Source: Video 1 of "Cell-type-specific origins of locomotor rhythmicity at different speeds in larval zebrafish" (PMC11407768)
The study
The authors make electrical recordings from excitatory spinal interneurons (V2a neurons) in 4-5-day-old zebrafish larvae. They ask how rhythmic activity arises at different swimming speeds. Those recordings are made in paralysed fish, where swimming is 'fictive': it is read from motor nerve activity after a mild shock to the tail fin.

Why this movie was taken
It shows real swimming in an unparalysed animal, for comparison with the fictive recordings. One freely swimming 5-day-old larva is touched near the head with a sharpened tungsten pin (the dark wire entering from the right) to stimulate somatosensory afferents. Single panel, greyscale high-speed video; no fluorescent marker is imaged, and no genotype or drug treatment is stated. Filmed at 2000 frames per second (0.5 ms per frame) and played back at 50 frames per second, 40 times slower than life. No clock or scale bar.

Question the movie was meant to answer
How does the larva move after the touch, and do its body shape and the frequency of its movements change with time?

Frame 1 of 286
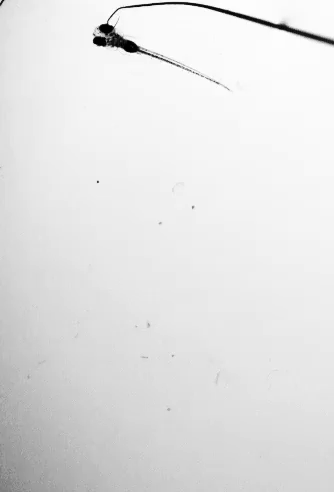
A 5-day-old zebrafish larva swims with a simple motor system: segmented muscle down both sides of the trunk and tail, driven by spinal motor neurons. From other work, V2a interneurons excite motor neurons on their own side, while crossing inhibitory neurons silence the opposite side. Left and right therefore alternate, and each bend travels from head to tail, pushing water backward. Touch on the head excites trigeminal endings in the skin, which drive hindbrain reticulospinal cells, including the Mauthner cell or its relatives (PMC6449028). Mauthner axons cross to the other side and can trigger a fast bend away from the touch.

The experiment delivers that touch and asks how a real escape unfolds: which bend comes first, and whether beat frequency and body shape change as the swim proceeds. Pin and larva advance in a repeating long-long-short step, so three file frames probably span five camera frames. The times given here use that clock, about 238 ms in all; at a strict 0.5 ms per frame they would be 0.6 as long and rates 1.7 times higher.

The larva is now at rest. Its trunk and tail lie almost straight behind the pigmented eyes and the dark swim bladder region, with only a slight curve at the tail tip, so neither side's muscle is visibly bending the body. The pin tip is already beside one eye, at or very near the skin. Whether the afferents have fired cannot be seen; no motor response has begun.

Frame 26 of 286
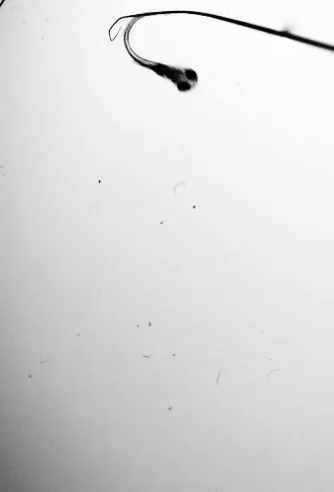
The larva is making a fast C-start escape. The pin jolts toward the head at about 2-3.5 ms, tipping the head a few degrees and slightly rolling a still-straight trunk. Muscle on the side opposite the touched eye then contracts and throws the head away from the pin. The bend appears first just behind the head by about 6-7 ms, while the tail tip has hardly moved, then spreads tailward and closes the body into a near-ring, snout almost at tail, by about 17 ms. The head turns by roughly 200°, about 145° of it after the head comes clear of the pin at about 8.5 ms, so the pin's small push cannot explain the turn.

If that jolt was the trigger, the response took only about 3-4 ms, but the skin may have been touched earlier. So strong, nearly one-sided recruitment fits a Mauthner-type command relayed to motor neurons, with crossed inhibition silencing the touched side; this is inferred, as no neuron is imaged.

By 21 ms the ring is opening. The front trunk has straightened and the head swung back by almost 20°, while the tail remains curved. The opposite muscle is probably starting the counter-bend at the front, although elastic recoil may contribute.

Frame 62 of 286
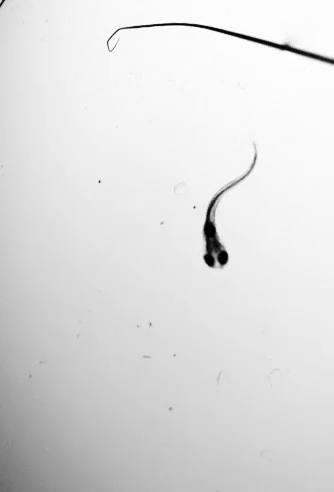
The larva has switched from the single escape turn to high-frequency, alternating swimming that carries it away from the pin. By 26 ms the front trunk has curved past straight toward the side opposite the C-start, so passive recoil alone cannot explain the counter-bend; muscle on that side must have contracted. The C-start side dominates again at about 35 ms, and the opposite side at about 45 ms. By 51 ms the front is bending back while the preceding bend occupies the tail, showing bends travelling tailward.

Matching bends recur every 18-19 ms, giving roughly 55 Hz. From other work, evoked fictive swimming in larvae runs at 40-70 Hz and free larvae can exceed 65 Hz (PMC11697752), so this is fast swimming. The waves have high amplitude: they involve the front trunk and swing the head through about 65-105°, while the larva advances just over a body length in 30 ms.

Probably, fast V2a neurons and large motor neurons are strongly recruited along the cord, with crossed inhibition enforcing alternation within half-cycles of about 9 ms. A slowing of the rhythm is not yet apparent.

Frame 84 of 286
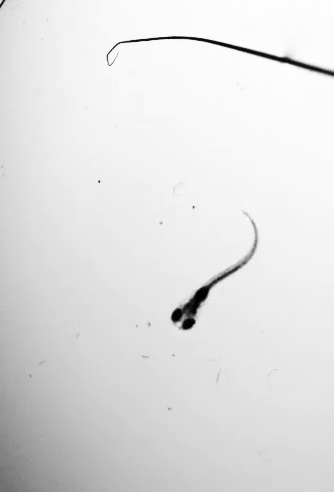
The larva has completed nearly one more full swim cycle, still in the fast, large-amplitude mode, but the rhythm has begun to slow. At 54.5 ms the whole trunk and tail curve toward the C-start side. The front trunk reverses by about 57 ms while the tail keeps its old bend, and by 64-66 ms the opposite bend fills the body. By 69.5 ms the front has straightened again, with that bend now confined to the tail.

Mid-body curvature now takes about 21 ms per cycle, or roughly 47 Hz, against 55 Hz before; the latest half-cycle, 12 ms instead of 9, accounts for the change. The head swings about 80° and the larva advances around 0.45 body lengths in 18.5 ms, also below earlier values, so drive is probably starting to wane.

The head-to-tail delay fits motor neurons recruited in sequence along the cord, probably by V2a neurons. Such deep bends in the front trunk suggest that fast muscle is still strongly engaged after the initial command, probably sustained by spinal circuits with continuing hindbrain drive.

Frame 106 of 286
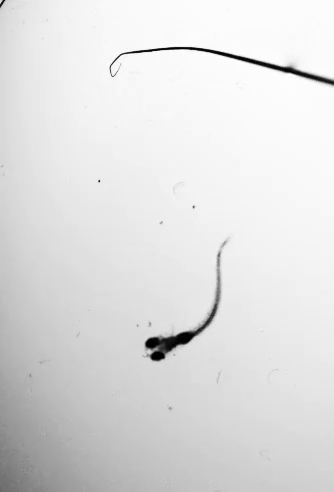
The larva keeps slowing: the drive behind the escape swim appears to be waning, although left-right alternation and head-to-tail travel stay intact. The C-start side takes over the front trunk by about 72 ms and its bend fills the body by 78 ms. The front has reversed by 82 ms, and by 87.5 ms the opposite bend occupies the front trunk while the old one lingers only at the tail tip.

A cycle now takes about 24 ms, or roughly 40 Hz, down from 47 Hz. The head swings only about 45-50°, and the larva advances about 0.3 body lengths in 18 ms. Bends are shallower in the front and middle trunk, yet the tail curves as deeply as before, so the weakening starts at the front.

From other work, two kinds of fast V2a neuron fire mainly at the highest swim frequencies (PMC6744451), so they and large motor neurons have probably begun to drop out, though weaker firing of the same cells could look alike. Muscle fatigue is unlikely so soon.

A faint projection behind the touched-side eye at about 82-89 ms is probably a pectoral fin opening. Such fins stay closed in fast swims and open in slower ones (PMC3281131), so it fits a change of swim mode.

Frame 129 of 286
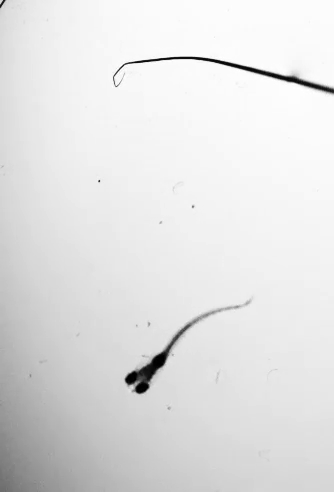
The larva's swimming rhythm continues its steady slowing, with left-right alternation and head-to-tail travel still intact. The opposite-side bend moves into the whole tail by 91 ms. The front trunk straightens at about 94 ms and curves toward the C-start side by 100 ms. At 107 ms that new bend fills most of the trunk and the old one survives only at the tail tip, roughly the mirror image of the posture at 87.5 ms.

Half-cycles measured along the body take about 15-17 ms, implying roughly 30-33 Hz if the two sides are symmetrical, down from about 40 Hz. The bend needs about 15 ms to pass from the front trunk into the tail, roughly twice as long as in the first beats. The head turns about 30°, and the larva advances roughly a quarter of a body length.

Because wave speed, rhythm and head swing fall together, the spinal circuits are probably shifting from fast toward slower V2a and motor neurons as hindbrain drive decays. Lower firing in the same neurons remains possible. Smaller head swings suggest weaker recruitment in the front trunk; some forward motion may be coasting.

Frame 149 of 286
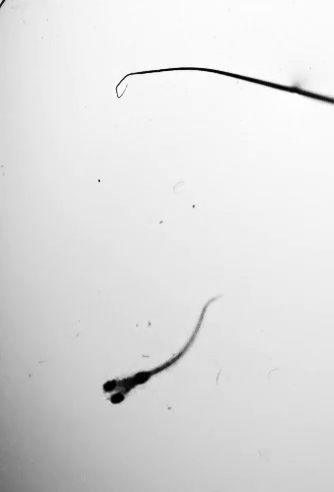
The larva is still slowing into a gentler swim, with the spinal rhythm orderly rather than collapsing. The front trunk straightens by about 110-112 ms and curves toward the opposite side by 117 ms. At 123.5 ms this bend spans the front and middle trunk, while the C-start-side bend has travelled into the tail end. Curvature at matching points along the trunk and tail repeats after about 31-35 ms, or roughly 28-32 Hz, which supports the earlier half-cycle estimate.

The head turns less than 20° and the larva advances only about 0.13 body lengths in 16.5 ms. Bending of the front trunk has dropped to about a third of its early depth, while the tail still bends as deeply as in the first beats. Motor output is therefore probably fading at the front first. The new bend argues against pure coasting: muscle on the opposite side is probably still contracting.

Such gentle bends fit slower V2a and motor neurons now carrying more of the rhythm, with fast units withdrawing, but the movie cannot distinguish this from weaker firing in the same cells.

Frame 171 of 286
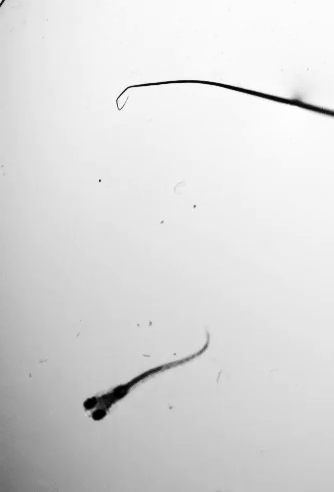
The larva now swims gently and slower still, with bending concentrated in the tail. The opposite-side bend takes over the whole tail by about 129 ms, then retreats into the rear half as the front trunk straightens by 132 ms. From 136 ms the front trunk curves gently toward the C-start side, and by 142 ms this shallow bend reaches the mid-trunk while the old one forms a tight hook in the rear third.

Comparable stages occurred near 91, 94 and 100 ms, so a full cycle takes about 38-42 ms, or roughly 25 Hz, within the 20-30 Hz range of slow swims in other larvae (PMC5499942). The head turns only about 8°, yet the larva still advances about 0.15 body lengths in 18.5 ms, so forward speed has barely changed.

A bend now needs more than half a cycle to reach the tail, against about a third early on, so the body takes an S-shape rather than a C. In other work, that S-shape keeps the head steady in slow swimming (PMC8921517). Front-trunk motor neurons are probably only weakly recruited, while the travelling wave maintains tail thrust, perhaps helped by coasting. The hook may partly reflect the flexible tail bending against water.

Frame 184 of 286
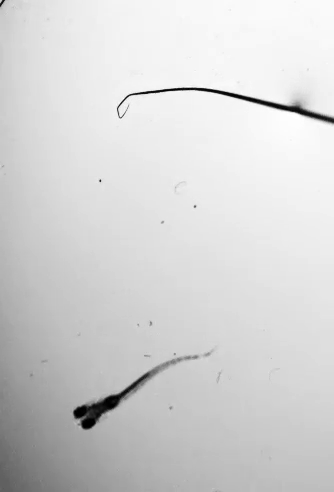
The larva keeps swimming gently, completing the sweep of one bend down the body with very little help from the front. The C-start-side bend, which had reached mid-trunk at 142 ms, moves into the rear half by 152.5 ms. The opposite hook shrinks toward the tail tip until only a faint upturn remains, and the front trunk straightens again. The travelling wave is therefore intact, but no new counter-bend is clear at the front yet.

A similar stage occurred near 107 ms, implying a cycle of about 44-45 ms, or roughly 22-23 Hz. This is slightly slower than the previous 25 Hz, and the slowing is becoming smaller from beat to beat. The head turns just 1-2°, while the larva advances about 0.07 body lengths in 10.5 ms, a little slower than before.

Orderly tailward travel at low amplitude probably reflects sequential motor neuron firing dominated by slow units, with coasting helping forward motion. The vanishing hook itself may owe much to elastic recoil and water drag on the thin tail.

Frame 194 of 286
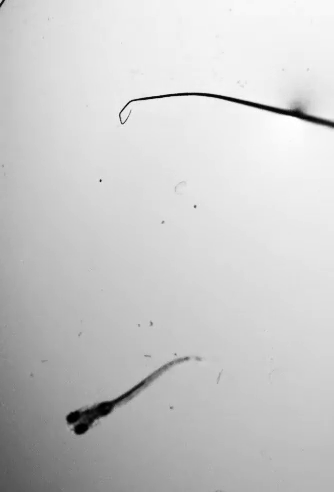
The larva is passing one gentle bend out through its tail while the next begins, faintly, at the front. The last trace of the opposite-side bend disappears from the tail tip by about 157 ms, and the C-start-side bend then occupies the whole rear third, with the tip bending the same way. The front trunk, straight to the eye before, now makes a very shallow curve toward the opposite side just behind the head, leaving the body in a weak S.

Left-right alternation therefore probably continues, with opposite-side motor neurons starting to fire at the front, although so slight a curve could be passive recoil. The rhythm has not clearly changed from the earlier 22-23 Hz estimate, since 8.5 ms is only a fraction of a cycle.

The tail's own bend, which had kept its depth through the earlier beats, is now only about half that of the preceding tail hook, so output is weakening there too. The head turns only 2-3°, and the larva advances roughly 0.05 body lengths, close to its recent speed. Low-amplitude tail thrust, probably from slow motor units, and coasting could both contribute.

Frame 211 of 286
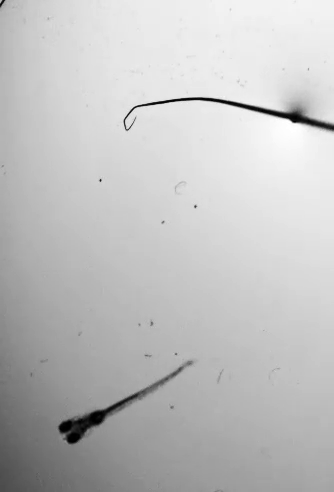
The larva's swim is fading in strength more clearly than in rhythm. The C-start-side bend runs out through the tail: it shrinks from the rear third to a hook at the tip by about 170 ms, and by 175 ms only a trace remains on an almost straight body. The following opposite-side curve has spread backward along the trunk, but so shallowly that it barely departs from straight.

This roughly mirrors the posture at 152.5 ms, so the half-cycle took about 21-22 ms, or roughly 22-24 Hz if the sides are symmetrical. The rhythm therefore appears to hold near its last estimate while bend amplitude drops. The backward spread modestly favours continuing alternation, but elastic recoil and water drag could also straighten the body.

The head hardly turns, and the larva moves about 0.1 body lengths in 14 ms, about the same speed as before despite the shallower bends. Probably only a few slow motor units remain active, with coasting supplying much of the motion.

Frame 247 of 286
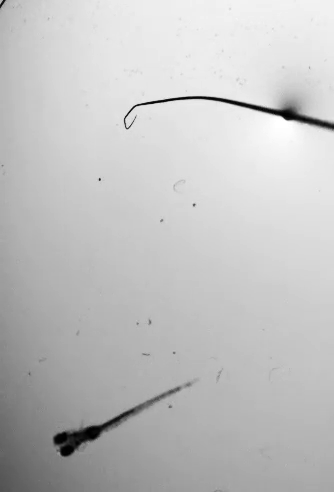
The larva has stopped making visible swimming bends and is gliding. The opposite-side curve did reach the rear third as a shallow upturn by about 180-185 ms, supporting continued head-to-tail travel, and it faded from the tip by about 195 ms. It took over the rear third about 21 ms after the C-start-side bend did, so the final half-cycle still fits roughly 22-24 Hz. At that rate a C-start-side bend should fill the rear by about 200-205 ms, but the body stays straight.

Bending thus fades below detection without a further marked slowing. Drive to the spinal circuits has probably fallen below what recruits enough V2a and motor neurons to bend the body, though weak firing could persist unseen.

The larva moves only about 0.1 body lengths in 30 ms, less than half its previous speed and partly sideways, as expected for residual momentum being lost to water drag. A faint projection behind the touched-side eye, seen from about 190 ms, is probably a pectoral fin opening. In other larvae the fins open in slow swimming and help brake after strikes at prey (PMC3281131), so it could help brake or steady the body here.

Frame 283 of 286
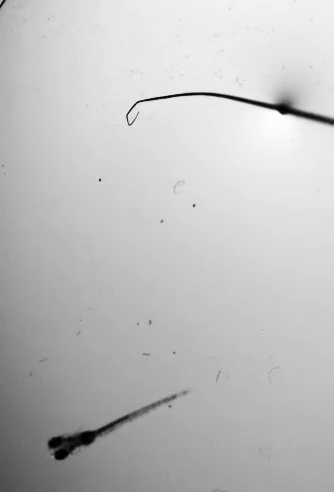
The larva stays in its post-swim glide and keeps slowing, with no sign that the spinal rhythm restarts. The trunk advances only about 0.05 body lengths in 30 ms, a little over half the previous rate. The body turns about 2° as the tail drifts slowly toward the C-start side, in one direction. At the last swim frequency, 30 ms would hold more than one half-cycle, so a reversing bend should have appeared; passive drift or slight residual muscle tone fits better. The probable pectoral fin fades from view by about 225 ms, so its braking role remains uncertain.

The bout thus ran from a C-start through deep, whole-body beats near 55 Hz to tail-dominated beats near 22 Hz, and visible bending ended by about 195 ms. Over the last beats frequency nearly levelled off while amplitude fell, so rhythm and recruitment are probably partly separable, as decaying drive leaves slower V2a and motor neurons active longest. In other work, two types of V2a neuron do favour timing and amplitude control respectively (PMC6744451). The absence of bending cannot show whether V2a neurons or muscle are still weakly active.

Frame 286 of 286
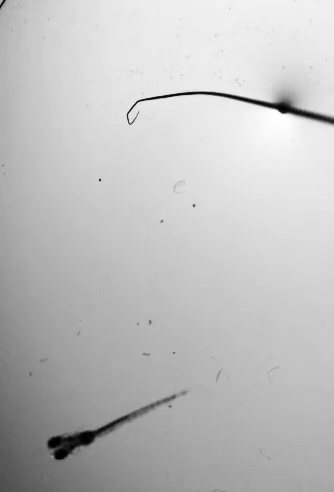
The larva did not visibly change over these last 2.5 ms: it keeps the same nearly straight posture, with no new bend behind the head and any forward glide too small to measure. This argues against a renewed escape turn or fast swim already under way, since the C-start bent the front trunk visibly within about 2 ms of starting. It says little about a slow rhythm, because 2.5 ms is only about 6% of a 22 Hz cycle; the longer straight glide before it is the better evidence that the bout has ended.

Drive to motor neurons has probably stayed too weak to bend the body, but weak or balanced activity on the two sides, and any continuing V2a firing, would need electrical recordings to detect.

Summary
The larva turns a head touch into an escape. From other work, skin afferents excite hindbrain neurons that drive a strong one-sided bend, then spinal circuits alternate left and right muscle along the body; no neuron or muscle activity is recorded here. Motion in the file steps long-long-short, so three frames probably span five camera frames; times use that clock (238 ms in all). At a strict 0.5 ms per frame, times would be 0.6 as long and rates 1.7 times higher, but the fold-change in rate is the same. After a small jolt of the pin at about 2-3.5 ms, the larva bent away from the touched eye by 6-7 ms and closed into a near-ring by about 17 ms. It then swam with deep, whole-body, tailward-travelling bends near 55 Hz until about 55 ms. The rhythm slowed gradually, to about 40 Hz by 80 ms, 30 Hz by 115 ms and 25 Hz by 140 ms, ending near 22 Hz. Bends faded first in the front trunk, then in the tail, and visible bending ended by about 195 ms. A nearly straight glide followed. Waning drive has probably withdrawn fast V2a and motor neurons first, leaving slower ones active longest, although weaker firing in the same cells could look similar.

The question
The larva makes a fast C-start, swims away and glides to a near stop, and both body shape and frequency change with time. Frequency falls about 2.5-fold, from roughly 55 to 22 Hz, while bends withdraw from the front trunk and the body form changes from C-like to S-like. The movie answers this clearly for one animal and one response. Frame 1 shows rest, frame 26 the C-start ring opening, frames 62-84 deep fast bends, frames 84-171 progressive slowing with a straightening front, frame 171 a hooked tail, frame 211 fading bends, and frames 247-286 the glide. The absolute rates depend on the inferred clock; they match evoked fast swimming (40-70 Hz) and slow swimming (20-30 Hz) in other larvae (PMC11697752, PMC5499942). Which V2a neurons cause the change is not shown.

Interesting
1. The rhythm slows steadily from about 55 to 140 ms, then nearly levels at 21-23 Hz while amplitude collapses. Rhythm and recruitment may be controlled partly separately, as two V2a types with timing- and amplitude-biased connections suggest (PMC6744451). Sure of the slowing; less sure of the plateau, which rests on about two cycles. Test: track many bouts, then record fast and slow V2a neurons with motor nerves through fictive bouts.

2. Front-trunk bending falls to about a third by 115 ms, while tail bending keeps its depth until about 135 ms. Front motor neurons may lose drive first, or the flexible tail may amplify small forces. Sure of the shape change, not the mechanism. Test: record motor nerves at several body levels in paralysed larvae, and model tail mechanics.

3. The C-start turns the head roughly 200°, but the final body axis lies only about 45° from the original. The opposite-side strokes turn the head back by about 90°, 110° and 80°, more than the C-start-side strokes between them (about 65°), so several beats, not one counter-bend, set the escape direction. Other larvae also partly reverse a roughly 180° C-bend with their counter-bend (PMC3281131). Fairly sure of the angles, but from one trial. Test: vary touch site over many trials, with and without Mauthner ablation.

